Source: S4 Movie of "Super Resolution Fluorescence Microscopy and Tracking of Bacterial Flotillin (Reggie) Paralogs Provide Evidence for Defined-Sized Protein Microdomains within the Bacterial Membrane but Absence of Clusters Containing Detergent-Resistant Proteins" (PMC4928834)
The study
The authors use super-resolution and time-lapse fluorescence microscopy to examine the size, position and movement of the flotillins FloA and FloT, and of other proteins that can be co-isolated with them in detergent-resistant membrane fractions, in living rod-shaped bacteria.

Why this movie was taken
It belongs to a set of single-colour time lapses comparing the dynamics of flotillins and proposed partner proteins. It shows live, late exponentially growing B. subtilis cells expressing KinC-YFP, a fusion of the membrane signalling kinase KinC, from the original gene locus. Cells for microscopy were immobilised under an agarose pad. There is one greyscale panel; bright signal is YFP fluorescence. Frames are 400 ms apart (20 frames, so about 7.6 s if none were dropped), played at 6 frames/s. No clock or scale bar is printed; the paper gives cells as about 2 to 4 µm long and 1 µm wide. The exact microscope setup for this movie is not stated in the caption.

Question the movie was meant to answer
How is the KinC-YFP signal arranged in the cells, and how does it behave from frame to frame over a few seconds?

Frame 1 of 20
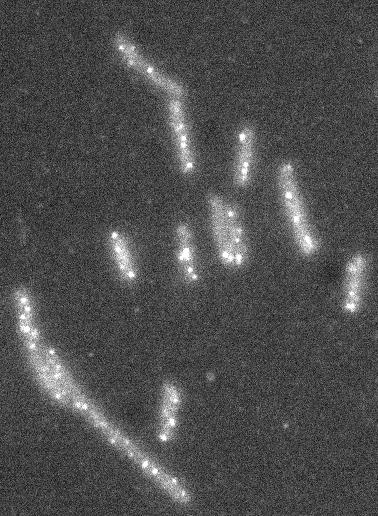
KinC is a sensor kinase anchored in the B. subtilis plasma membrane. From other work, in fast-growing cells it feeds phosphate toward the master regulator Spo0A through the phosphorelay, though modelling suggests it can become a phosphate sink when growth slows (PMC8749435); low to intermediate Spo0A~P switches on biofilm matrix genes. Potassium leakage, for instance caused by surfactin, has been proposed as its trigger (PMC3667857). KinC has also been placed in flotillin-organised membrane domains with FloT. If the two share a lasting platform, they should have similar arrangement and mobility, and this time lapse tests KinC's side of that comparison.

At this moment KinC-YFP is unevenly distributed: most rods, and the long chains or filaments, carry several compact foci over a weaker diffuse signal. Foci lie along the cell body and often near the ends, as in the adjacent pair at the centre, so KinC is not confined to one pole or a single cluster. The long filament's wide region is twice the normal width (about 2 µm) with two parallel ridges of signal, so it is probably two cells lying side by side, and its foci may belong to either. Brightness varies, which probably means differing numbers of KinC molecules per focus, or unresolved neighbours; the spots are too near the optical limit to give true assembly size, and the brightest are clipped. The diffuse signal may be dispersed or fast-moving KinC blurred during exposure, plus out-of-focus light and autofluorescence. One frame cannot show whether the foci are anchored, wander in the membrane or exchange molecules.

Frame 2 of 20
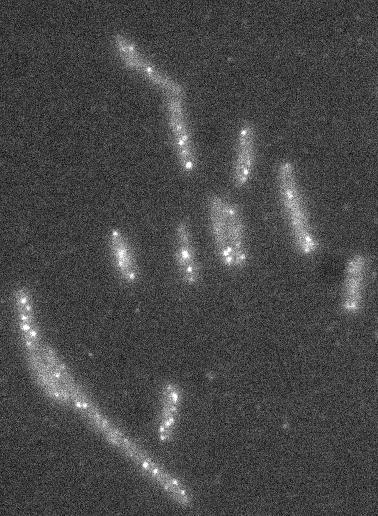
KinC behaves as a mixed population over this 0.4 s: some foci hold their place while others shift, fade, vanish or appear. In the long filament, the close pair just past the wide region and several foci toward the far end stay put, as does the spot at the end of the upper chain. Yet the wide region loses its bright upper-edge focus and a weaker one while two others remain, the long rod on the right loses one near mid-cell, and the cluster at the end of the central pair rearranges, with its right-hand spot weaker. In the lower short rod a focus emerges about 0.6 µm from the lower-pole one, so gains accompany losses from the start. The cells have not moved, so these changes arise within them.

Small KinC assemblies diffusing in the membrane could shift this far, and some may have slipped around the cell's curve out of focus. YFP bleaching probably contributes, since cell signal drops by about a fifth in this single step, and YFP can enter reversible dark states (PMC4571581), so a lost spot need not mean a dissolved cluster. The persistent foci argue against all KinC diffusing freely, but two frames cannot establish anchoring.

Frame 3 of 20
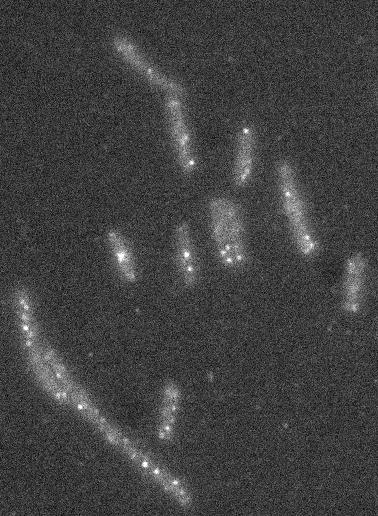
KinC's foci keep turning over on the 0.4 s scale, and some that looked fixed now look less so. In the long filament, the close pair just past the wide region is reduced to one spot, so my earlier reading of that pair as stable was premature; one member may have bleached, left focus or merged with its neighbour. Just inside the wide region a second focus appears beside an existing one. Bleaching cannot create that, so an assembly moving into focus, local clustering or YFP recovering from a dark state is more likely.

Losses still dominate: the small left rod loses much of its polar signal while its mid-cell focus persists, and the lower short rod's bright upper focus fades strongly. The end spot of the upper chain shifts by about 0.25 µm, judged against cell width, and becomes more compact. Slow membrane diffusion could move it that far, but so could the loss of one of two unresolved neighbours. Three foci near the filament's far end hold position again, keeping a less mobile population plausible.

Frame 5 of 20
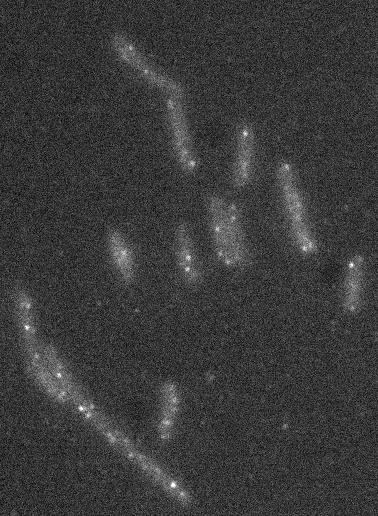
KinC foci continue to be lost and gained over these 0.8 s, which makes simple bleaching of a fixed pattern an incomplete explanation. The central pair loses spots from its end cluster while a focus emerges along its left side and lasts two consecutive frames. Near the upper end of the far-right rod, a focus that was already faintly present roughly doubles in brightness while overall cell signal falls by about a quarter. Such persistence makes noise unlikely; small assemblies settling into the focal plane, local gathering or YFP recovery could all produce it.

Some KinC remains local: the small rod left of the central pair keeps two foci, but their spacing shortens by roughly 0.2 µm, suggesting restricted wandering rather than rigid anchoring. The long filament's far-end trio, which I took as less mobile, loses two members one after the other, so only one supports that view. The small left rod's bright mid-cell focus also dims sharply; with overall signal falling, bleaching probably drives many losses.

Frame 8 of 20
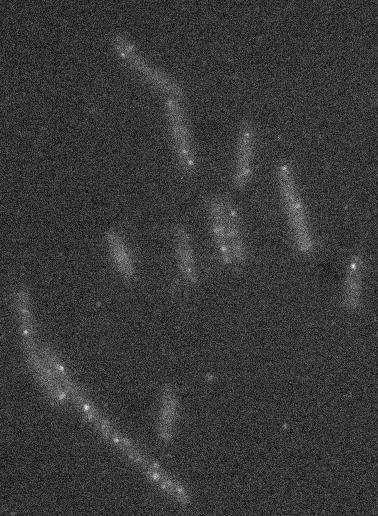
KinC now looks like a mix of foci that keep a fixed neighbourhood and others that vanish or appear within a frame or two. In the long filament, the focus just past the wide region persists through this 1.2 s, shifting by roughly 0.3 µm at most, and the upper-pole focus of the far-right rod also stays, dimming and then brightening. Two other filament foci, one in the narrow arm and one in the wide region, dim strongly and then recover roughly 0.4–0.5 µm from where they were. Movement of one assembly in and out of focus, YFP blinking or replacement by a neighbour could each explain this; such recoveries weaken my view that bleaching drives many losses.

Bleaching still fits the fading diffuse signal and the small left rod's loss of its mid-cell focus. In the lower short rod a bright upper-pole focus flares in one frame, and in the next no clear focus is left in the cell, too abrupt for gradual bleaching of many YFPs. Near the filament's far end, the previously stable bright spot fades and shifts, while one of the lost trio members brightens again at its old site and lasts three frames with steps of up to about 0.4 µm. Persistence here therefore does not require permanent anchoring.

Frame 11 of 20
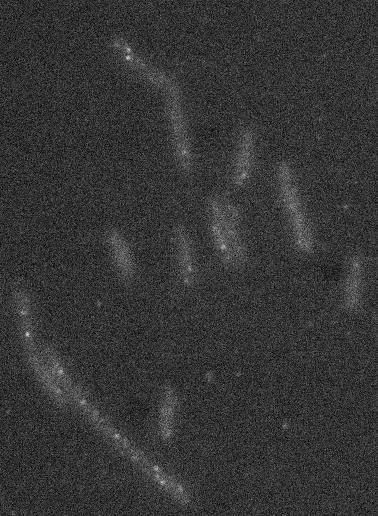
KinC keeps returning to certain membrane neighbourhoods while other foci are lost, so over these 1.2 s it looks more like slow, local wandering with turnover than a fixed lattice. In the long filament, the narrow-arm focus stays within about 0.2 µm, dimming and then brightening, and one at the edge of the wide region within about 0.3 µm. The focus just past the wide region weakens and steps roughly 0.4 µm toward that region, probably as a slowly diffusing assembly, though replacement by a neighbouring focus would look the same. In the upper chain, the end focus that had lasted since the start disappears in one step, while a weaker neighbour about 0.8 µm away stays within 0.1 µm. The same cell region thus holds both behaviours.

The far-right rod's polar focus, which I had counted as persistent, fades to under a third of its brightness and shifts slightly, and the long right-hand rod loses its upper and mid-cell foci in one frame. Bleaching or exit from focus could explain both. Gains continue: the small rod left of the central pair shows a second focus near its lower end for two frames, and two spots brighten near the upper chain's top end, too abruptly to separate arrival from YFP recovery.

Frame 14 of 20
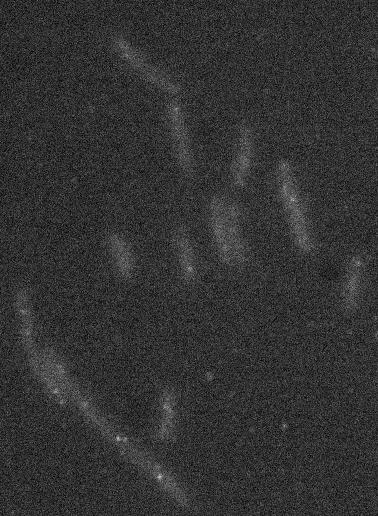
KinC keeps a few membrane neighbourhoods occupied while much of the surrounding pattern thins out. In the long filament, one focus in the narrow part beyond the wide region persists through all 1.2 s, shifting by only about 0.1–0.2 µm. A second spot about 0.5 µm away appears, drops out and returns, so either assemblies move in and out of focus there or its YFP blinks. One edge of the wide region also keeps its focus.

The narrow-arm focus fades steadily, as bleaching of several YFPs would produce, while the central pair's bright focus is lost between two frames. The far-end pair dims, then a single bright spot stands between its two members, where a weaker spot had been; merging is possible, but brightening or replacement at that site looks the same.

The far-right rod's polar focus remains faint rather than lost, within about 0.2 µm. The long right rod regains a mid-cell focus roughly 0.5 µm from the one it lost, so bleaching alone does not explain that loss. Such recurrence could mean locally confined KinC, but not necessarily the same molecules.

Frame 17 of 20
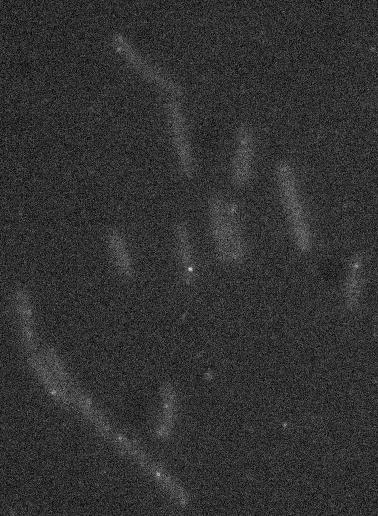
KinC can stay in one small patch of membrane for over a second, and the signal there can even grow. In the small rod left of the central pair, the focus near the lower end nearly doubles in brightness from one frame to the next while staying within about 0.1 µm. The diffuse signal does not rise with it, so local gathering of KinC or an assembly settling into focus fits best; YFP recovery is also possible. The far-right rod's polar focus also holds its site to about 0.2 µm, faint at first and then brighter, and in the long filament the lower-edge focus of the wide region dims and recovers without leaving its place.

Elsewhere turnover continues. The long right rod loses its mid-cell focus again, while a new one appears near the upper end of the central pair. The filament's far-end spot breaks into weak spots, then is bright and single again, which weakens my suggestion of a merger: neighbouring assemblies that blink or move through focus would look the same. Confinement thus looks real but local, and applies to only some foci.

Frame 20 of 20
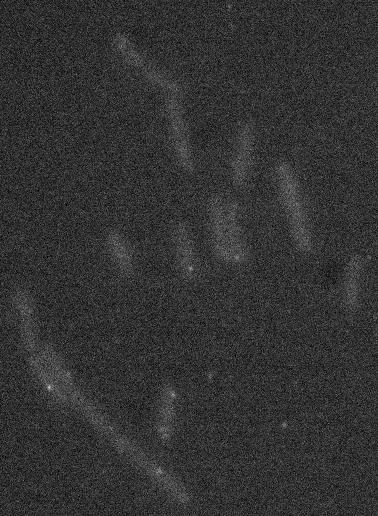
KinC is still in heterogeneous, changing foci at the end, with local persistence beside rapid turnover. In the small rod left of the central pair, the lower focus stays within about 0.1 µm through all 1.2 s while dimming. Its site has carried a focus in essentially every frame since the start, brightening and dimming within a patch of about 0.2 µm. The filament's far-end focus also keeps its neighbourhood, though it splits into two weaker spots on the way. In the lower short rod, a second focus appears near the upper end while the mid-cell one is still visible, and only the upper one lasts. Their coexistence rules out one assembly simply hopping between sites.

The filament loses both foci beyond its wide region, including one that had lasted several seconds. The wide region's lower-edge focus vanishes for two frames, and a brighter one then appears about 0.4–0.5 µm away; a neighbouring assembly could have replaced it. The far-right rod's polar focus also disappears.

Overall, KinC appears neither uniformly free nor fixed in a lattice. A few sites stay occupied for seconds, at least one for the whole movie, while most are lost or change sooner; bleaching, blinking and focus loss limit measured lifetimes, and comparison with FloT needs its own movie.

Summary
KinC is a plasma-membrane sensor kinase that, from other work, feeds phosphate toward Spo0A and biofilm matrix genes in fast-growing cells (PMC8749435). This movie reports where KinC-YFP sits, not whether it is signalling. At 0 s most rods and the long filament carry several KinC foci, about 60 clear ones in all, over a diffuse signal, along the cell body and near many ends. By 0.8 s many foci have gone and others have appeared or moved. Gains and brightenings continue through 1.6–4 s, so loss of YFP from a fixed pattern cannot be the whole story. By 2.8 s fewer than half as many clear foci remain, and by 5.2 s most rods have one or none. Some KinC stays local: the small rod left of the central pair keeps a focus near its lower end throughout, within about 0.2 µm, fading by 4.8 s, brightening by 6.4 s and dimming again. At 7.6 s only about six clear foci remain. Slow diffusion, local confinement and exchange could all contribute. Cell signal falls to about a fifth of its start, probably by photobleaching, not KinC leaving the membrane.

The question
The movie answers partly. The arrangement is clear: KinC-YFP forms multiple discrete foci over diffuse signal, best seen in frame 1 before fading. The behaviour is heterogeneous: only about two-thirds of clear foci lie within 0.2 µm of one in the previous frame, and about a third after 2 s, still well above chance. KinC is therefore neither a static lattice nor uniformly free. In the paper's FloT-YFP movie at the same interval, about 80% of foci still lie on earlier sites after 2 s, and this holds when FloT's signal is reduced to match KinC's fading. FloT sites thus look steadier than KinC's, which argues against most KinC sitting stably in them, though this compares one movie of each. True lifetimes, diffusion rates and cluster sizes remain unresolved, because bleaching, blinking, focus loss and 400 ms sampling can mimic turnover and make linking spots ambiguous. Co-localisation with flotillins cannot be judged from one label.

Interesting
1. In the small rod left of the central pair, a KinC focus occupies nearly the same lower-end site in essentially all 20 frames, and a weaker one in the upper chain stays within 0.1 µm for over 3 s. These might be preferred membrane sites or slow assemblies. Confidence is moderate, from two sites. Sparse photoactivatable KinC tracking, alongside FloT, FloA and division-site markers, would test it.

2. Several late foci vanish within one or two frames, whereas the filament's narrow-arm focus faded gradually from 4 to 5.2 s. Foci may differ in KinC copy number, some holding only a few molecules. Confidence is low, since movement out of focus looks similar. Step-bleaching counts against single-YFP standards, with TIRF, would help.

3. Diffuse signal still outlines the rods at 7.6 s, after most foci are gone. It could be a dispersed KinC pool that exchanges with foci, or largely autofluorescence. Confidence in a KinC pool is low. Unlabelled cells imaged identically would set the background, and single-molecule tracking or FRAP could then test exchange.

